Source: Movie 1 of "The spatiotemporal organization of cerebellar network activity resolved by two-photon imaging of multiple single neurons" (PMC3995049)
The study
The authors build a scanless two-photon microscope, in which a spatial light modulator splits the laser into spots aimed at chosen cells, and use it to record calcium signals from many neurons at once in acute sagittal slices of cerebellar vermis from 18- to 25-day-old Wistar rats.

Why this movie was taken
It is an example recording with electrical stimulation of the mossy fibers, the input to the granular layer. Slices are bulk-loaded with Fura-2AM, a calcium dye that gets dimmer when calcium rises. Left: at first an image in blue, later a view in green with small bright spots; probably the reconstructed two-photon image used to choose cells, then the camera view during multi-spot illumination (colours are not explained). Right: a plot of DF/F (%) against time, axis 0 to 4 s. Which cell or cells the trace comes from, the cell type, the stimulus time and pattern, and the scale are not stated for this movie.

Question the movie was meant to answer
Does fluorescence in the selected spots change around mossy fiber stimulation, and if so in which direction, when, and in which spots?

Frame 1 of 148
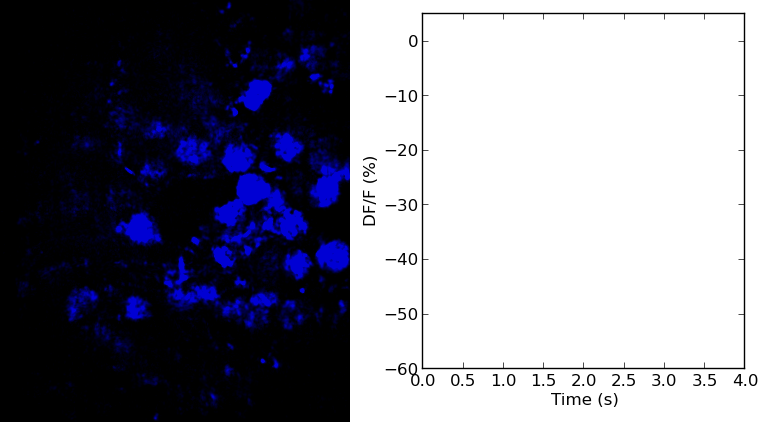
The cells here are cerebellar neurons, probably granule cells, in a living slice. In the granular layer, mossy fibers release glutamate onto the short dendrites of granule cells inside glomeruli, where Golgi cell axons add GABAergic inhibition. AMPA and NMDA receptors depolarise the granule cell, and calcium enters through NMDA receptors and voltage-gated channels; pumps, exchangers and buffers then bring it back down. How strongly each cell responds depends on how many of its mossy fibers are active and how much inhibition it receives, so neighbours can differ, which is why many cells are recorded at once.

Fura-2AM enters cells as an ester and is trapped once esterases cleave it. Because calcium binding dims the dye under this excitation, an activated cell should produce a negative DF/F, and the plot's axis, reaching to −60%, leaves room for that.

For now the frame shows anatomy only. Roughly a dozen compact, rounded somata hold strong dye, while others are faint or patchy, probably from uneven loading or depth. The dark gaps between them may be glomerular neuropil or unloaded cells. Brightness here reflects dye content as well as calcium, so it does not rank activity. The plot is empty: no response has been measured yet.

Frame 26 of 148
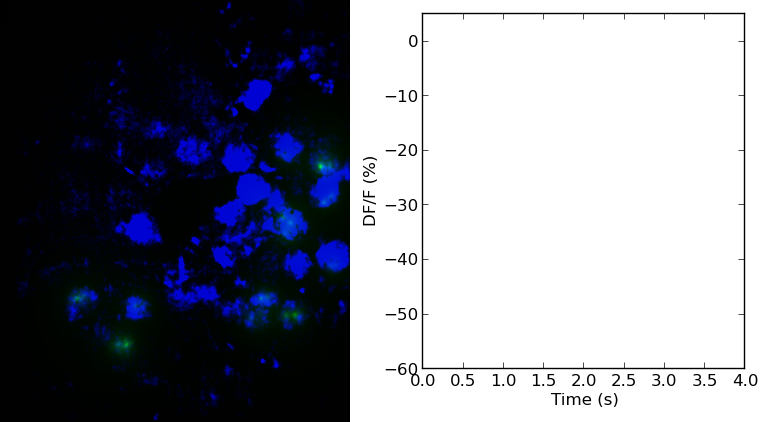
The cells show no measured activity yet: the stained somata keep the same shape and position, and the plot is still empty. What appears, all at once and at full strength, is fluorescence from about eleven sites, probably the camera view of cells picked for spot illumination laid over the anatomical image, so this new light should not be read as neurons switching on.

The sites coincide mostly with loaded cell bodies: one large group, and a trio lying apart from it. If these are granule cells, the two groups probably sample partly different sets of mossy fibers. Several of the brightest sites, including the brightest of the trio, lie on weakly stained cells, so this light does not simply follow the anatomical signal; dye content, depth and laser power may all contribute.

In resting neurons, cytosolic calcium typically lies below Fura-2's dissociation constant, leaving much of the dye calcium-free and bright. That reserve is what lets a calcium rise register as dimming.

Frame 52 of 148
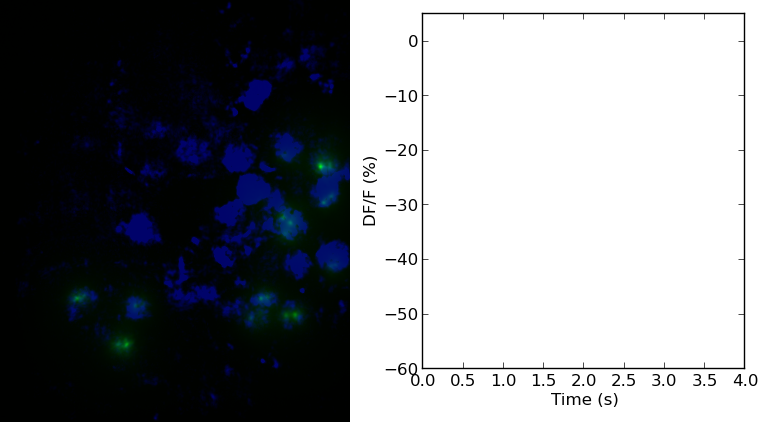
The cells' calcium is still unmeasured. Fura-2 dimming is what activation should look like, but here every stained body loses exactly half its signal at once, including small fragments and cells with no spot on them. Synaptic input could not recruit all of these equally, so this is the anatomical image being faded out. The emission from the targeted cells has not changed at all since it appeared, not even by camera noise, so it is a still picture, and mossy fiber drive remains untested.

With that overlay weaker, the recorded sites are clearer: several somata contain two or three bright points, with much dimmer emission around them. Each site therefore reports mainly part of a cell, perhaps because several spots were aimed at it or because dye is concentrated in compartments. This matters for timing: in granule cells the nucleus fills most of the soma, so a somatic signal can mix calcium in the thin cytoplasmic rim with slower nuclear calcium, and would probably lag and smooth the synaptic entry in the dendrites.

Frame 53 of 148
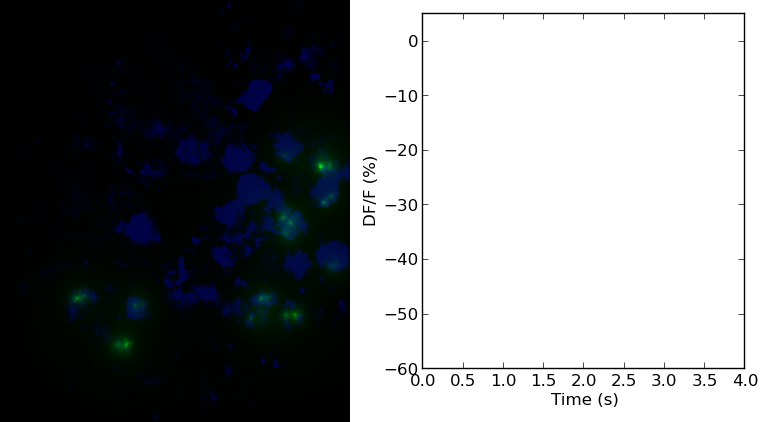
The neurons are still not being measured. The stained bodies drop from a half to a third of their first anatomical signal, by the same proportion whether or not they carry a spot, which continues the image fade already described. The emission from the targeted sites is again the same still picture, so its steadiness is neither a resting baseline nor evidence that mossy fiber input has left the cells alone.

If these are granule cells, quiet is a plausible starting state: in other slice work, tonic GABA-A receptor current lowers their input resistance and raises the current needed to fire (PMC3723448).

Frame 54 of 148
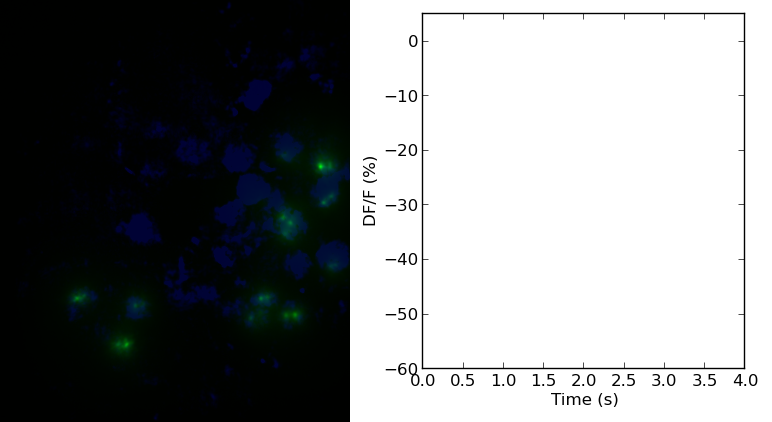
Nothing in the neurons can be seen to change. The anatomical stain drops another small, equal step in targeted and untargeted cells, and the targeted sites are the same still picture, so neither a resting level nor any effect of mossy fiber stimulation has been measured.

For the same reason, the fixed positions and outlines of the somata say nothing about whether the slice is stable.

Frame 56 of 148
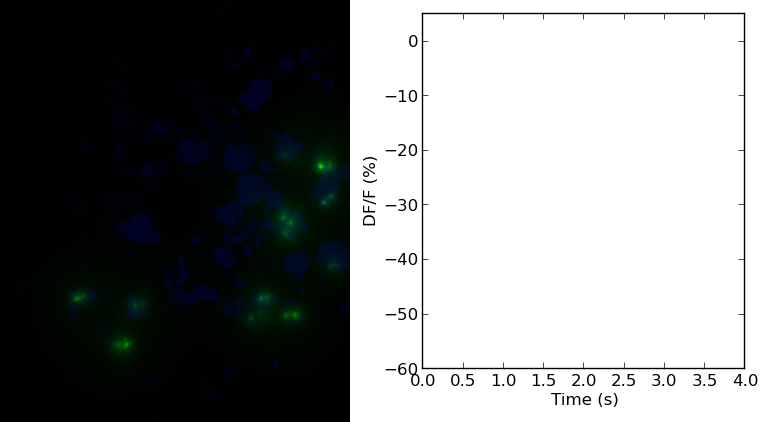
The neurons' activity is still unmeasured: across these two frames the anatomical stain loses another equal share in targeted and untargeted cells, over an unchanged still of the targeted sites.

As the stain recedes, several well-loaded somata near the middle of the group are left with no clear spot emission. If they have no spot, any response in them will go unreported, so the recording samples only part of this local population. This matters because, in other granular-layer work, one mossy fiber terminal shares its glomerulus with several tens of granule cell dendrites (PMC8011397), and Golgi cell inhibition spreads across many glomeruli. Neighbours of a responding cell could therefore be excited or held back without appearing in the measurement.

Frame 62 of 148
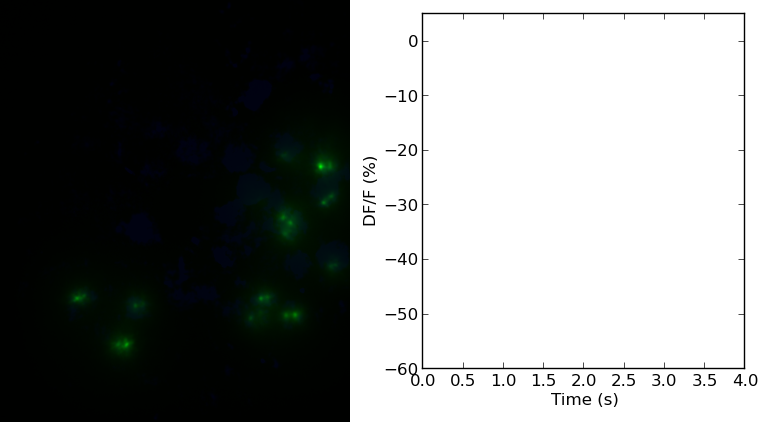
The neurons' calcium is still unmeasured. The anatomical stain has almost gone, down to about 8% in every cell whether targeted or not, while the targeted sites remain the same still picture. Synaptically driven calcium would more likely dim Fura-2 abruptly in the engaged cells and then let it recover, so this is still the image fade, and mossy fiber drive is untested.

With little stain left, the soft glow around several sites stands out beyond their bright points. Some of it is probably scattered light from the same soma, but bulk-loaded Fura-2 also enters neighbouring cells and neuropil, so a site could include some signal from nearby dendrites or mossy fiber terminals. If that share is substantial and those structures stay quiet, a real calcium rise in the soma would appear as a smaller fractional dimming; if they are active, they would add to it.

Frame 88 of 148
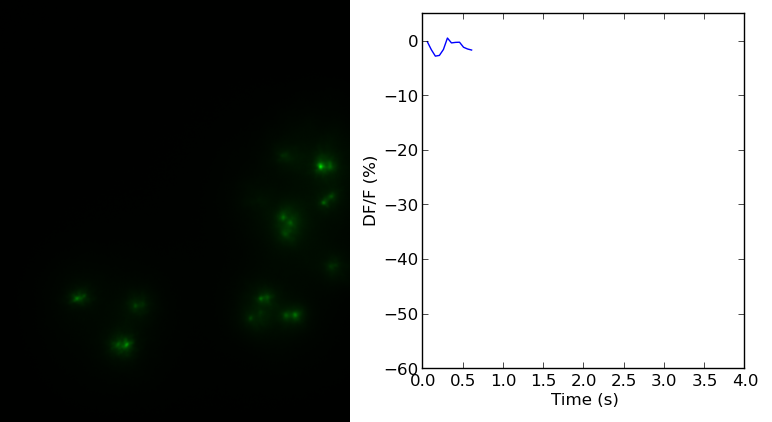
The recorded cell or cells appear to be near resting calcium, and this is the first actual measurement: the targeted sites now flicker from sample to sample, so the view has become live. The trace dips to nearly −3% by about 0.15–0.2 s, returns to around zero by 0.3 s, then drifts to about −1.7% at 0.6 s. The dip has the sign of a calcium rise, but all eleven sites dim slightly together at that time. A small change in excitation light or focus explains that more easily than simultaneous weak input to every cell.

The latest image holds a larger change of the same kind: every targeted site loses about 3–6% in one sample, including both groups, with no lateral shift of the points. No cell stands out, so it does not look like selective mossy fiber recruitment, although shared weak input cannot be excluded. The trace has not yet registered it.

Points arrive about every 50 ms, so single spikes will not be resolved in time. With no stimulus marked, this looks like a baseline, but only provisionally.

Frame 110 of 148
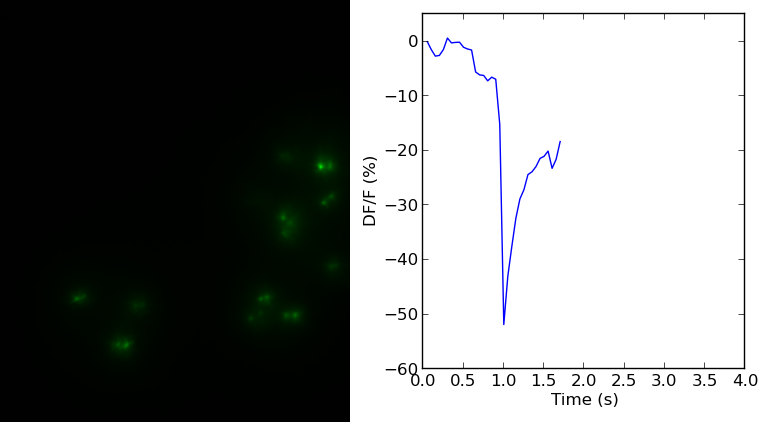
The neurons now undergo a large, fast calcium rise, probably the response to mossy fiber stimulation, although no stimulus is marked. DF/F falls from about −7% at 0.9 s to −52% at 1.0 s, as Fura-2 should when calcium floods in, probably through NMDA receptors and voltage-gated channels during synaptic depolarisation and spiking. The trace belongs to one cell: the brightest of the trio lying apart from the main group follows it within about 1%.

The other sites dim in the same 50–100 ms, but unequally: by about 45% in the recorded cell, 29% in its two-point neighbour, 27% in the soma with three points, 12–22% in most others, and only 3–7% in the brightest site of the main group and the soma beside it. That spread rules out a simple laser drop and fits unequal mossy fiber drive and inhibition. In similar slices, responses vary from cell to cell, weaken toward the edge of the activated area and grow when GABA-A receptors are blocked (PMC7599228). The two-point neighbour starts sliding about 0.1 s early, a hint of sequence.

Recovery is fast: the recorded cell regains half its fall in about 0.2 s, then slows near −20%. Buffers, pumps and exchangers probably do this. The earlier step to −6% at 0.65 s is shared by every site, including those that barely respond, so a light or focus change is likelier than early activity.

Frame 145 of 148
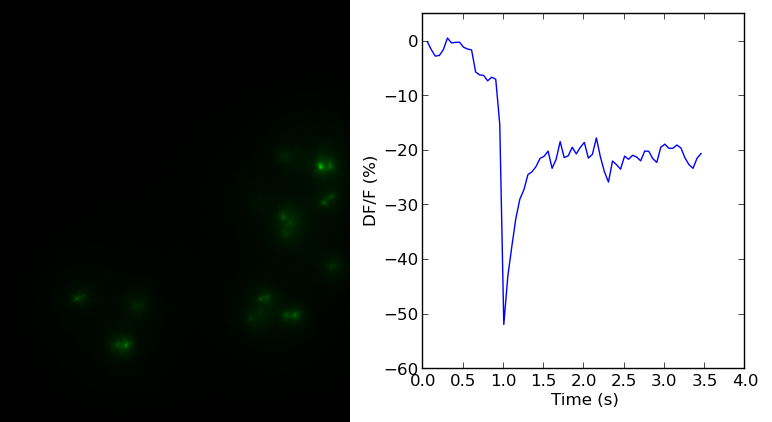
The recorded cell has finished its fast calcium recovery but does not return to baseline. From about 1.5 s to 3.45 s, DF/F hovers near −20% with no net trend. Measured toward that plateau, the transient decays with a time constant of roughly 0.15 s, plausible for buffering plus pump and exchanger extrusion in small somata.

The plateau is harder to explain. Slow calcium clearance alone should creep upward, and bleaching alone should keep falling; the two could cancel, or calcium could be held up by continued firing or lingering glutamate. The other cells favour some optical or dye loss: even the barely responding site of the main group ends about 10% down, the soma with three points falls further to about −26%, and the dimmest-responding member of the trio slides to about −37%, below its own response. In two trio cells this late loss is concentrated at the bright points and much weaker in the glow around them, whereas the response dimmed both. Bleaching or a focus change would do that more readily than calcium throughout the cell.

No second response is clear. Around the brief dip to −26% near 2.3 s, most sites drop by 2–8% within one sample while the recorded cell and one other move the opposite way. A small movement of focus or beam fits this better than synaptic input, so the evidence favours one main episode of activation.

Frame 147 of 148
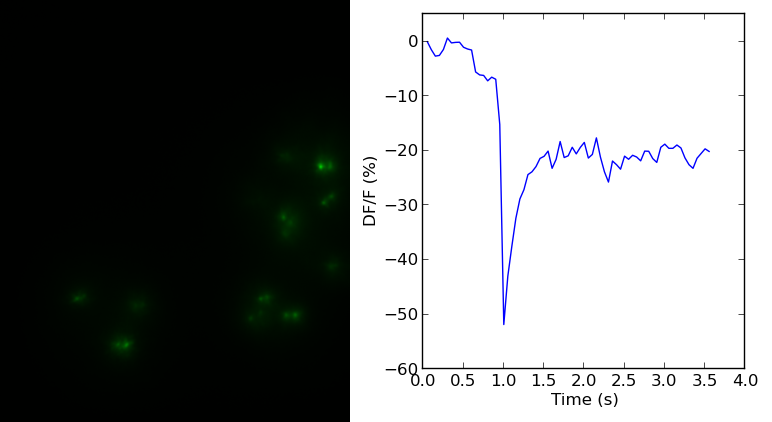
The recorded cell stays in the same altered state, with no further response. The two new points, near −20% at 3.5 and 3.55 s, end the small dip to about −23% at 3.35 s, which puts it within the plateau's fluctuation. Every targeted site dims slightly together in the last sample, mostly by 1–2%, which is the shared flicker rather than a response in one cell; the point patterns hold.

Part of the lasting offset predates the main response: the signal was already near −7% just before the large drop, through a step shared by all sites, so only about 13 of the 45 points lost then remain unrecovered. That residue has now held for about 2 s. If it is calcium, entry and extrusion must be nearly balanced at a higher level, for example through continued firing; dye loss or a focus change would look the same in this trace, and the continuing losses in other cells make them a likely part of it.

The movie shows one transient calcium rise, probably driven by mossy fibers, largest in the plotted cell, clear in most targeted sites and slight in a few.

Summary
In the cerebellar granular layer, mossy fiber glutamate depolarises granule cells while Golgi cells inhibit them. Calcium enters through NMDA receptors and voltage-gated channels, then buffers, pumps and exchangers lower it. The recorded cells are probably granule cells, and their Fura-2 dims as calcium rises.

Until the trace begins, the frames are still pictures of the anatomy and about eleven targeted sites; the fading stain is not activity, and nothing is being measured. On the plot's clock, the recorded cell stays within about 3% of baseline until 0.6 s, then steps to about −6% at 0.65 s together with every other site, probably through a light or focus change. Between 0.9 and 1.0 s, DF/F falls from −7% to −52%, indicating a large, fast calcium rise, probably synaptically driven. Half the fall is regained within about 0.2 s. From about 1.5 s to the end, the signal hovers near −20%, with no clear second response. That offset could be sustained calcium, dye loss or a focus change.

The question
Largely answered. Fluorescence decreases, as expected for a calcium rise: the main drop starts after 0.9 s, reaches −52% at 1.0 s, and is followed by incomplete recovery. The trace matches one site, the brightest of the trio lying apart from the main group. The other sites dim at nearly the same time: by about 29% in its two-point neighbour, 27% in the soma with three points, 12–22% in most others, and only 3–7% in the brightest site of the main group and the soma beside it. These values are not corrected for background, and scattered light could account for the smallest. Frame 95 shows the dimmest image, one sample before the trace reaches its minimum in frame 96; frames 145 and 147 show the plateau. No stimulus is marked, so the link to mossy fibers rests on the movie's description, and latency cannot be measured.

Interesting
First, the cells respond together but very unequally. In similar Fura-2 slices, responses fall off from the core of the activated area and increase when GABA-A receptors are blocked (PMC7599228), so unequal mossy fiber drive and Golgi inhibition are likely reasons. The unequal dimming is clear, its cause is not. Background-corrected traces before and after GABA-A block would test it. A dye of lower affinity would also show whether the −52% peak approaches Fura-2 saturation.

Second, the recorded cell stays near −20% for about 2 s, while most other sites keep losing light late in the recording, in two trio cells mainly at the bright points themselves. This favours bleaching or focus change as part of the offset; lasting calcium remains possible. Imaging near Fura-2's isosbestic wavelength would reveal dye loss or focus change; blocking firing with tetrodotoxin after the peak would test for sustained spiking.

Third, the two-point neighbour of the recorded cell begins to dim about 0.1 s before the common drop. Confidence is low, because this is one trial at about 50 ms per sample and the cell also loses light later. A review reports that the first study with this kind of microscope found sequences of activation after mossy fiber stimulation (PMC8971197), so repeated trials with a marked stimulus and faster sampling would be worthwhile.

